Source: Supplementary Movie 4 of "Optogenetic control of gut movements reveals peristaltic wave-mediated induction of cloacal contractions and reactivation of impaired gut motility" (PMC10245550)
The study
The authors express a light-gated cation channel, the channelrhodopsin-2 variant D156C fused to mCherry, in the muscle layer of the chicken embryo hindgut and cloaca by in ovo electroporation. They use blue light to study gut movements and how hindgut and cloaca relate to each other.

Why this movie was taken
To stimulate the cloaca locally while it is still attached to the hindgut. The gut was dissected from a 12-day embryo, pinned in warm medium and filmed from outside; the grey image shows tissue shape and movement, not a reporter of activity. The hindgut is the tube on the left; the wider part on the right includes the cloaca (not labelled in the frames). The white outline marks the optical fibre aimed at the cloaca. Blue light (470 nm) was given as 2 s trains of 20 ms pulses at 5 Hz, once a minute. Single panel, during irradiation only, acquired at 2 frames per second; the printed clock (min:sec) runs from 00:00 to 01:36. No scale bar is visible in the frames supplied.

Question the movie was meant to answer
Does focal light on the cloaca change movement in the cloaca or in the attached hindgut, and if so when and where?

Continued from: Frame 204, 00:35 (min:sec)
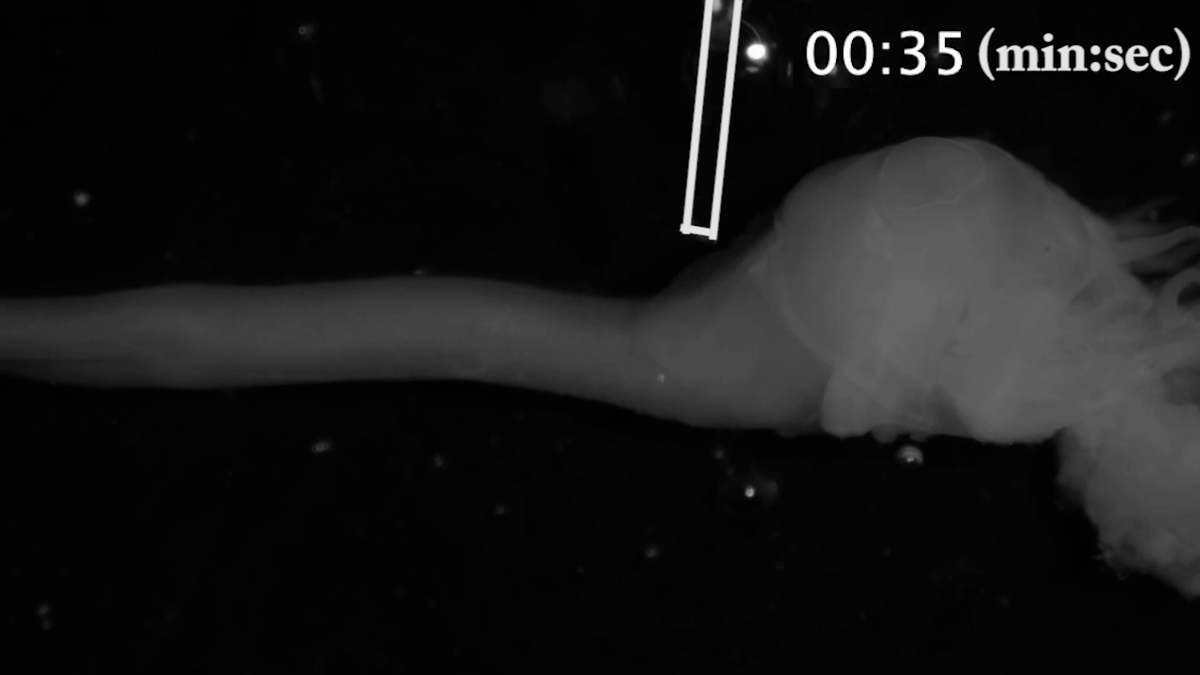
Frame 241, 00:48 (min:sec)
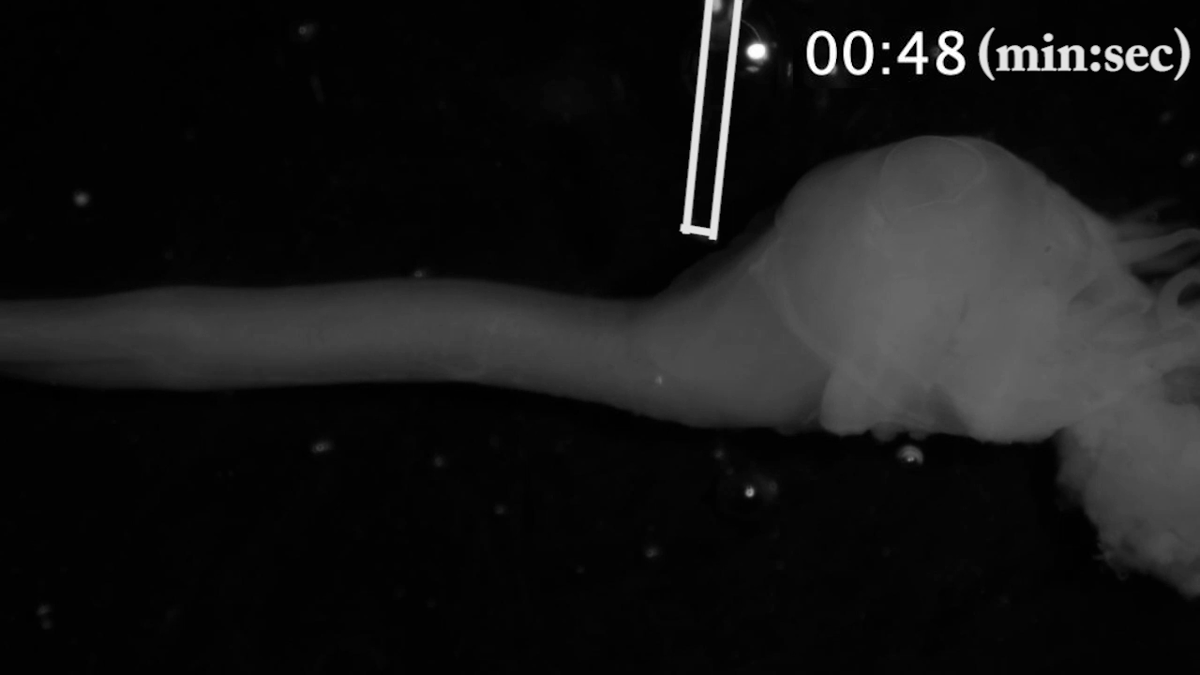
The cloaca and hindgut are now close to rest, with no new contraction in either. The neck's pale spot creeps only slightly farther from the dome, and the hindgut sinks a trace more without narrowing. The dome keeps its height and contour, while the cleft beside the small lobe on its underside goes on reopening a little. Because the cleft opens as the neck lengthens, it is most likely part of the same slow passive settling.

About 36 seconds after the light ended, the hindgut has still formed no constriction ring in view, which further weakens the case for a delayed peristaltic response to this train. The cloaca has also made no comparable spontaneous contraction since. That silence is only weak evidence that the earlier one was light-evoked, because other day-12 cloacas contract spontaneously only about once every two minutes (PMC8874353). With one train a minute, the next is due near 01:10, and the muscle approaches it relaxed enough for a repeat response to be recognised.

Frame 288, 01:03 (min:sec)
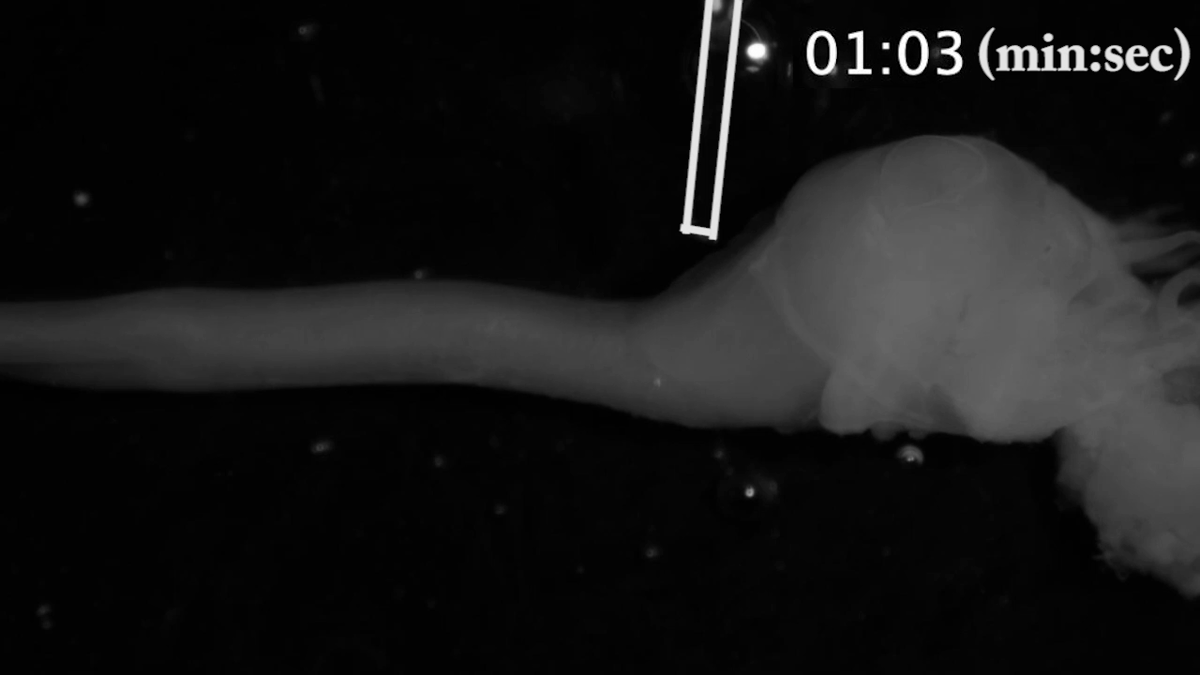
The cloaca and hindgut are at rest, and the first response has fully played out. Over these 15 seconds the neck's pale spot and the hindgut creep down by barely detectable amounts, while the dome keeps its shape and the tube its width. The wall has probably reached its passive balance. Some D156C channels could still be open, but any remaining depolarisation is not producing visible force.

The hindgut has shown no constriction ring in view during the whole first minute, either evoked or spontaneous. Its own pacemaking is therefore slow, weak or quiet here, so the missing wave could reflect low excitability of the tube as well as poor signalling from the cloaca. The cloaca, too, has stayed free of any second contraction for about 50 seconds after the light ended. If it contracts promptly after the train due near 01:10, coincidence with a spontaneous event becomes much less likely.

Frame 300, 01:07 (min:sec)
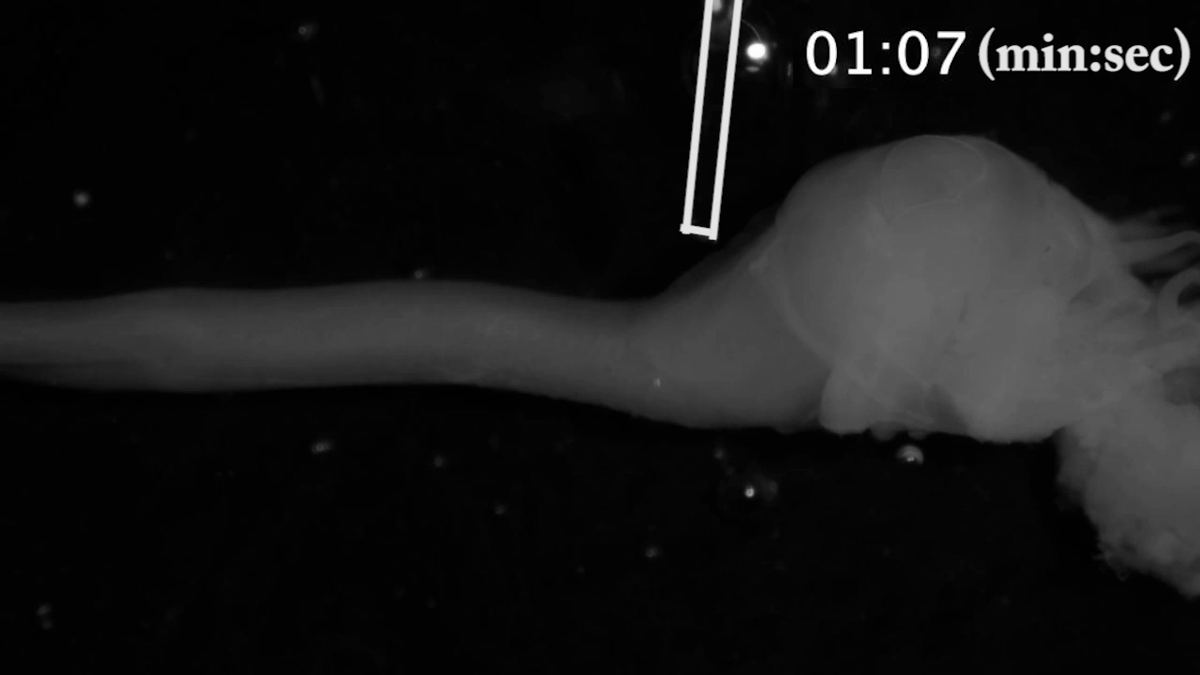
The cloaca and hindgut remain at rest, with no visible contraction in either over these four seconds. The neck's pale spot, the dome's contour and the hindgut's width all hold steady, and even the slow downward creep of the past half minute is no longer detectable. The wall has therefore probably settled, with whatever force remains in its muscle balanced by the stretch of the tissue. Shape alone cannot show whether the membrane has fully repolarised or every D156C channel has closed.

No irradiation bar has appeared yet, so this serves as a fresh baseline just before the second train. It is a cleaner one than the preceding minute, because a later shift of the neck could no longer be mistaken for leftover recovery. Whether the muscle is equally excitable after its first prolonged depolarisation is still unknown.

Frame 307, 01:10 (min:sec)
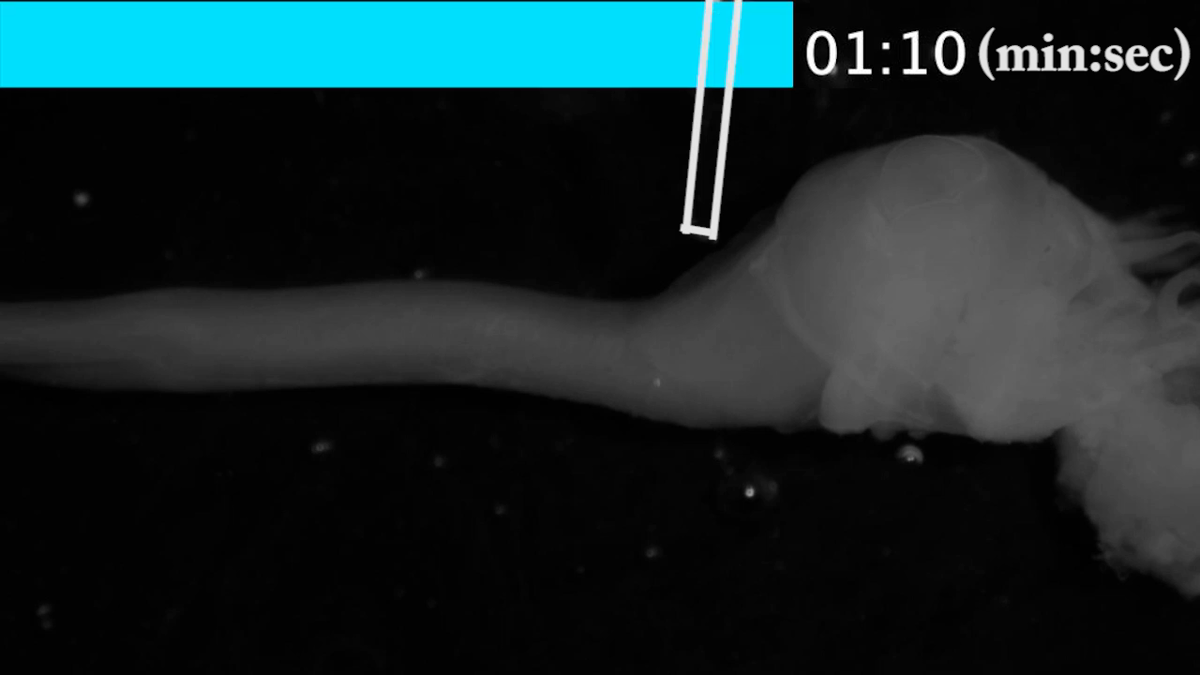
The second light train is now starting, one minute after the first, so the cloacal muscle beneath the fibre is probably being depolarised again, but nothing has moved yet. Up to the moment the irradiation bar returns, the neck's pale spot, the crease at the hindgut junction, the dome's contour and the hindgut's width all hold still. No spontaneous contraction is therefore under way in view to be mistaken for a response.

This stillness at onset matches the first train, when the cloaca moved only about a second later, and it fits the time needed for calcium entry and myosin activation. A similar delay and the same shortening of the neck would make a light-evoked contraction much more likely than a coincidence. A weaker or later response could mean that some D156C channels or calcium channels have not fully recovered from the first depolarisation, though the movie cannot distinguish these.

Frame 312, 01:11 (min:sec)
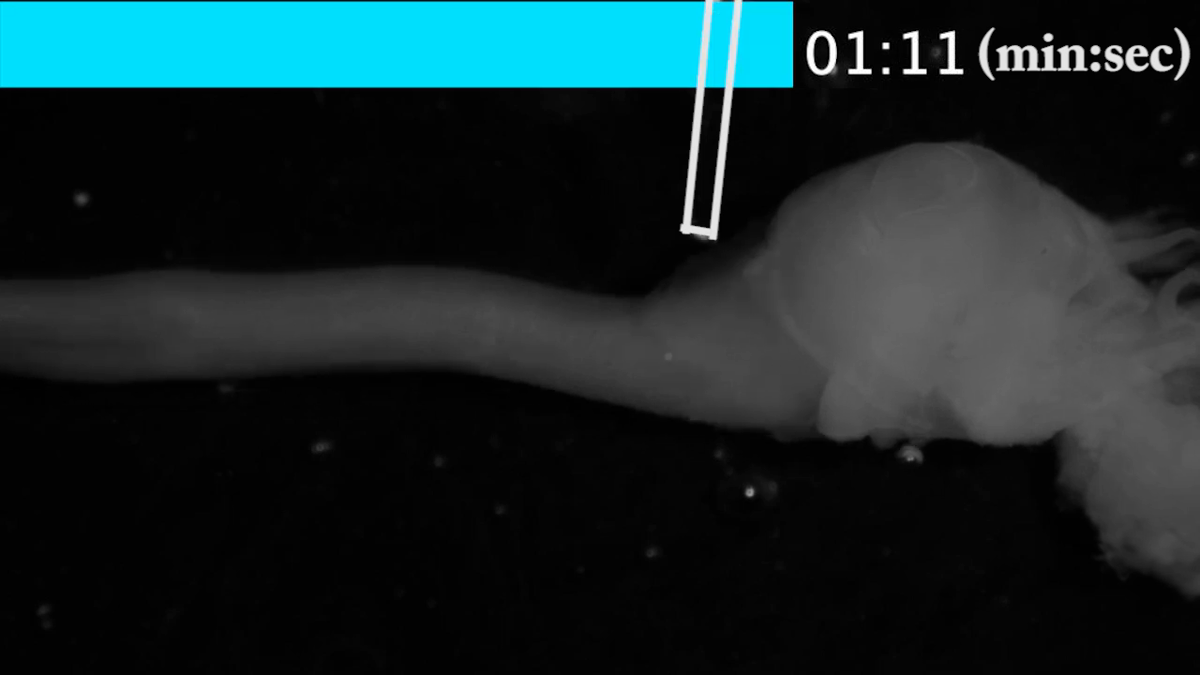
The cloaca is contracting again, about a second after the second train began, so the contraction is now much more likely to be light-evoked than a coincidence. The order also repeats: the tissue stays still at first, with no hindgut wave arriving, then the neck abruptly shortens beneath the fibre. Its pale spot moves toward the dome and upward, the dome sinks and shifts slightly toward the neck, and a dent forms between them. A similar delay after a minute's rest suggests that enough channels and contractile machinery have recovered to respond. Two repeats cannot exclude an effect of light independent of the channel, which would need unexpressing tissue as a control.

The hindgut lifts with the neck, covering a stationary speck above it and uncovering another below. Its middle stays nearly constant in width. Its far stretch looks wider, as in the first response, but again only because the second strand is exposed; the main strand keeps its width, so the tube is probably rolling as it lifts. With no constriction ring, passive traction still fits best; active longitudinal shortening remains possible.

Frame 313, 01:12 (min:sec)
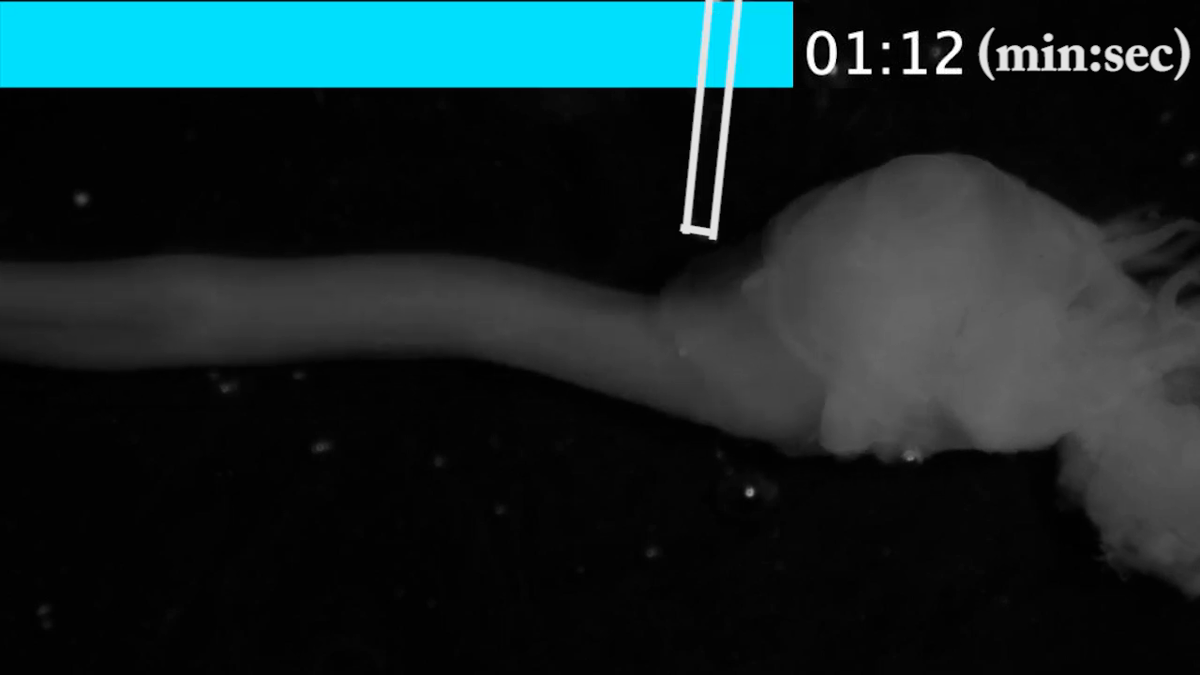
The cloacal contraction is deepening while the second train is still on, and it follows the same course as the first. The neck beneath the fibre keeps shortening: its pale spot moves toward the dome, the dome's near edge shifts slightly to meet it, and a crease reappears where the hindgut joins. This repeat suggests that the light recruits the same stretch of muscle each time, probably through renewed calcium entry and myosin activation.

The dome's top and underside sink by similar amounts, and its surface outline fades, so the cloaca is again tilting or shifting as well as contracting.

The hindgut rises, with both edges moving together, and bends more steeply into the neck. Its far stretch and the end of the dark line along it slide toward the cloaca, and the second strand is exposed a little more while the main strand keeps its width, so the tube is being displaced and rolled. With no constriction ring, traction by the cloaca remains the simplest explanation, though longitudinal muscle in the hindgut could also be shortening.

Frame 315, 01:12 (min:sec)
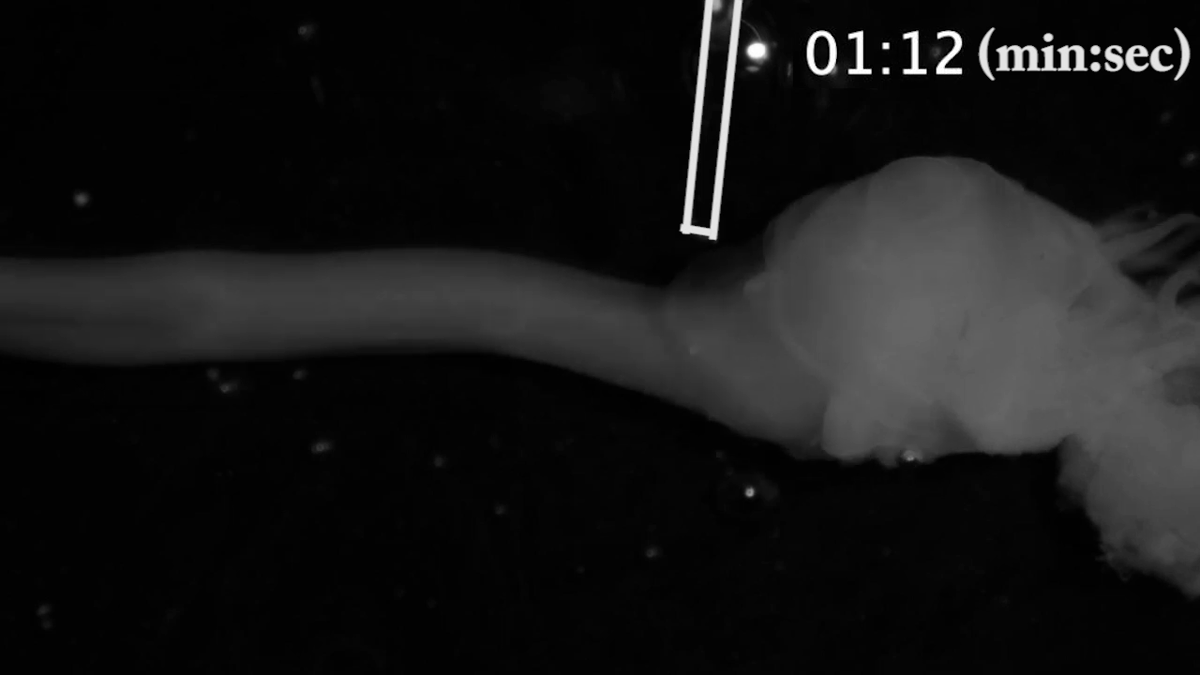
The second light train has apparently ended, since the irradiation bar is gone, but the cloacal neck is still shortening, as it did when the first train stopped. Its pale spot and the crease at the hindgut junction move closer to the dome, whose near edge barely shifts. Repeated persistence past the light fits lingering D156C depolarisation, together with calcium and active myosin that outlast it; the movie cannot separate these.

The hindgut rises, its two edges moving together, and slides toward the cloaca. Its thicker far stretch and the end of its dark central band travel roughly as far as the neck's spot, while debris beside the tube stays put. The visible tube is therefore moving nearly as one piece, with little stretching or shortening along its length. That favours traction from the cloaca over contraction of longitudinal muscle within this segment, although a small contribution, or shortening beyond the view, remains possible. No constriction ring has formed.

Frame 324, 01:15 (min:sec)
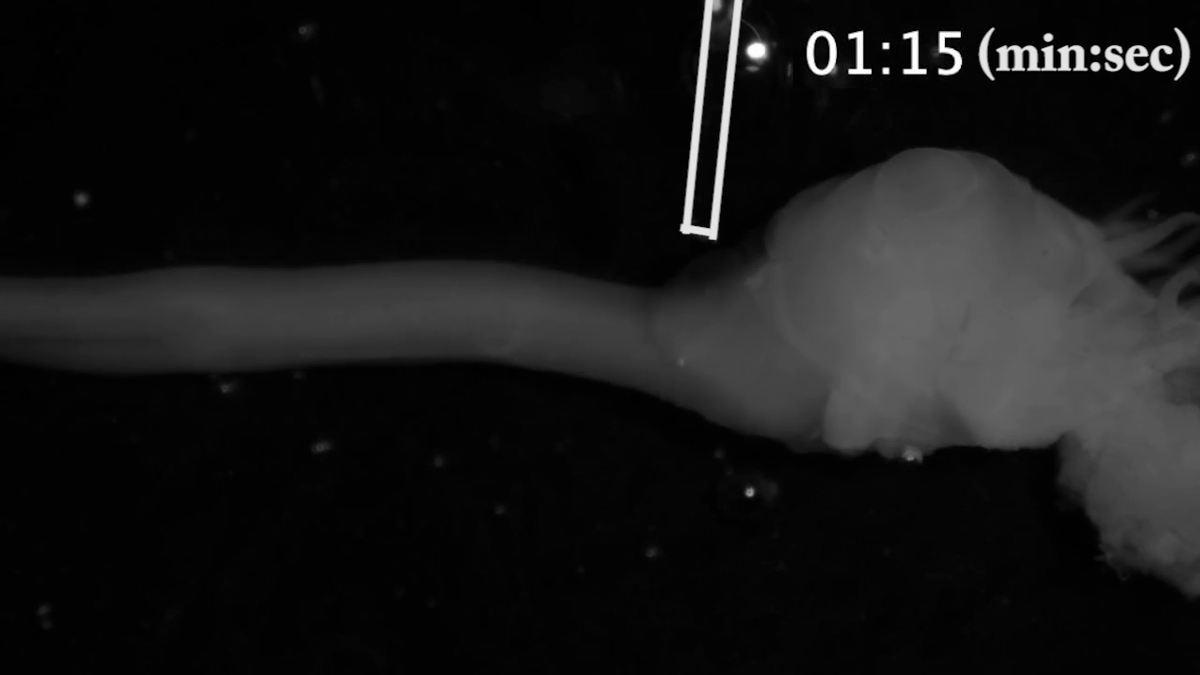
The cloacal contraction has peaked and begun to relax. The hindgut rises slightly until about 01:13, roughly a second after the light ended, then sinks as the neck's pale spot moves away from the dome and downward. Peak force outlasting the light, followed by gradual yielding, fits D156C channels closing slowly and myosin switching off as calcium is cleared, with recoil of the stretched tube helping. The neck holds its shortest length only briefly and yields sooner than after the first train: about three seconds after the light it has regained nearly half its shortening, whereas the first time it had barely begun. Calcium channel inactivation, stronger potassium current or fewer channels reopening could each shorten the hold; the movie cannot choose.

The dome again becomes more peaked, with almost no gain in height, and its small lobes draw slightly upward as the neck yields. Because this shape change repeats, it probably belongs to the evoked response: either dome muscle remains active longer than neck muscle, or the dome reshapes and tilts as traction eases.

The hindgut's middle sinks with little change in width, covering specks below it. Its far stretch narrows as the second strand rolls back out of view, while the main strand keeps its width. No travelling wave appears.

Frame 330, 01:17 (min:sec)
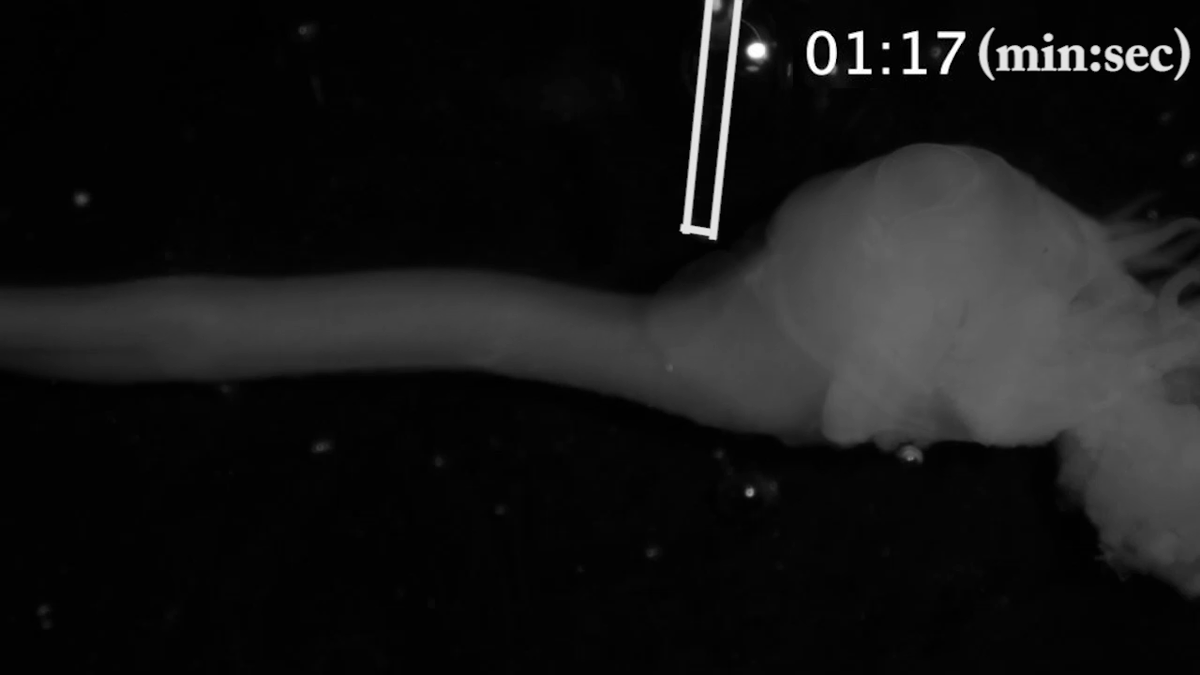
The cloacal neck keeps relaxing, about five seconds after the second train, and the hindgut is following it back toward rest. The neck's pale spot and the crease at the hindgut junction move steadily away from the dome, and the spot also sinks, in the same order as after the first train but sooner. The neck has now regained about seven tenths of its shortening, against about four tenths at this stage the first time. The decay of force is therefore repeatable in form but not in timing, so some step among D156C closing, calcium clearance and myosin switching off may have changed with recent use.

The hindgut's upper and lower edges sink by similar amounts, so its width barely changes. A faint curved mark in its wall slides away from the cloaca about as far as the neck's spot, so this segment is being carried back with little stretching or shortening. No constriction ring is visible.

The dome's top and underside both rise slightly, pointing mainly to the cloaca tilting or shifting back as traction eases, although residual dome contraction is not excluded.

